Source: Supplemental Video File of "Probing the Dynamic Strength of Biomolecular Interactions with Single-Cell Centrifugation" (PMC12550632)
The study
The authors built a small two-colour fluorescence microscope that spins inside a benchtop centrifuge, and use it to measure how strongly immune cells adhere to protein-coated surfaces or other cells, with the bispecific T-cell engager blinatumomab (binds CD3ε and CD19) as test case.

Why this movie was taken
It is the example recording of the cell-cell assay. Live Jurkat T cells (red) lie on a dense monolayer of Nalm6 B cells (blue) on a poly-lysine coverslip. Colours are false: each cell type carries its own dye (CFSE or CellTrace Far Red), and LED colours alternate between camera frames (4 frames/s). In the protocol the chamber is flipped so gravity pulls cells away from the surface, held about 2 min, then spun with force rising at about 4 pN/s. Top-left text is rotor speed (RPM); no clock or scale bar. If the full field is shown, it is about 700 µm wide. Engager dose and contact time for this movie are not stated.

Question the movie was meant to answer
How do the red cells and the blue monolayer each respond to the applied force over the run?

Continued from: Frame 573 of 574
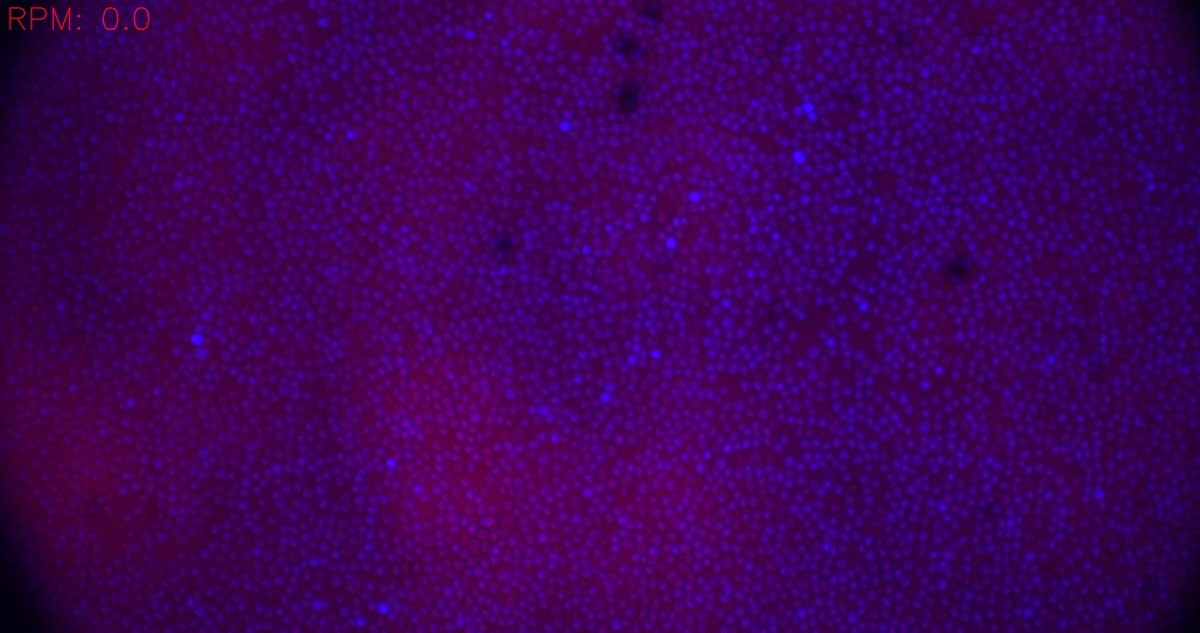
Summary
Each movie frame pairs two camera exposures taken at 4 per second, so it lasts about 0.5 s; this also makes the static hold match the stated 2 min. Times are on that basis. Blinatumomab, if present, and native adhesion hold Jurkat T cells to Nalm6 cells, which poly-lysine anchors to glass. Force loads each cell according to its volume and excess density.

- 0 RPM (0 to roughly 129 s): Once inverted, near frame 18 (9 s), about half of the T cells sank by frame 73 (36 s). Departures then slowed, leaving about 240 attached when the spin began.
- Rising speed (from frame 258, 129 s): T-cell losses were rapid and asynchronous through 679 RPM (frame 275, 137 s) and 1,077 RPM (frame 297, 148 s). About ten focused T cells remained at 1,737 RPM (frame 359, 180 s). The last lifted and left between about 2,420 and 2,455 RPM (frames 440-444, about 220 s), at perhaps 200-400 pN.
- Lawn, peak and unloading: From about 2,000 RPM the Nalm6 lawn lost roughly 1% of its cells per 36-38 frames, with gaps opening, through the peak of 3,020 RPM (frames 527-529, about 264 s). The total loss was about 3–5%. Losses almost stopped by the return to rest (frame 557, 278 s). Released T cells did not visibly return.

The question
The T cells detach progressively over a broad range of loads: half under gravity, most of the rest by about 1,340 RPM, and a strong tail up to about 2,450 RPM. The Nalm6 lawn stays almost intact while the T cells leave, then sheds a small minority at the highest loads. Frames 1, 73, 275, 297 and 444 show the T-cell loss; frames 397, 445, 509 and 573 show gaps opening in the lawn while most cells keep their neighbours.

The movie answers the comparative response clearly: T-cell contacts usually fail before B–glass anchorage. It answers the strength question only partly. Forces are estimates, blur does not mark the exact rupture, the last T cells and the weakest Nalm6 cells fail over overlapping loads, and the blinatumomab contribution cannot be separated without engager-free controls.

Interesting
1. Slow lifting before release. Some T cells become halos that persist for seconds, notably in frames 279-443, including the very last one. This suggests membrane tethers, which in neutrophils need about 35–45 pN each (PMC8230032). Moderately sure of restraint, less sure of tethers. Test with a membrane dye and side-view imaging, or by changing membrane–cortex attachment.

2. The strongest T cells may not be held by one B cell. Most of the last T cells to leave are smaller than typical, and five of the last seven stood over dark spaces between Nalm6 cells, against about one in seven random positions. They could grip several B cells, or the poly-lysine glass, instead of having more bridges. Fairly sure of the position, unsure of the contact. Test by counting T cells on bare poly-lysine and by imaging contacts from the side before spinning, then vary engager dose and contact time.

3. The lawn has its own breaking range. Nalm6 cells leave singly and in small patches, with no T cell beside them, from frame 397 on. Weak seating, crowding or dragging by neighbours could explain this. Sure of the loss, unsure of its cause. Test with a lawn-only run and with denser or covalent anchorage, because lawn failure caps the T–B strength the assay can measure.

4. T–T cohesion can outlast T–B attachment. One group leaves as a unit at spin-up (frames 217-269), yet other groups separate cell by cell. Moderately sure for that group; its cause is unknown. Compare sparse T cells with preformed clusters, with and without blocking LFA-1 or ICAM-1.

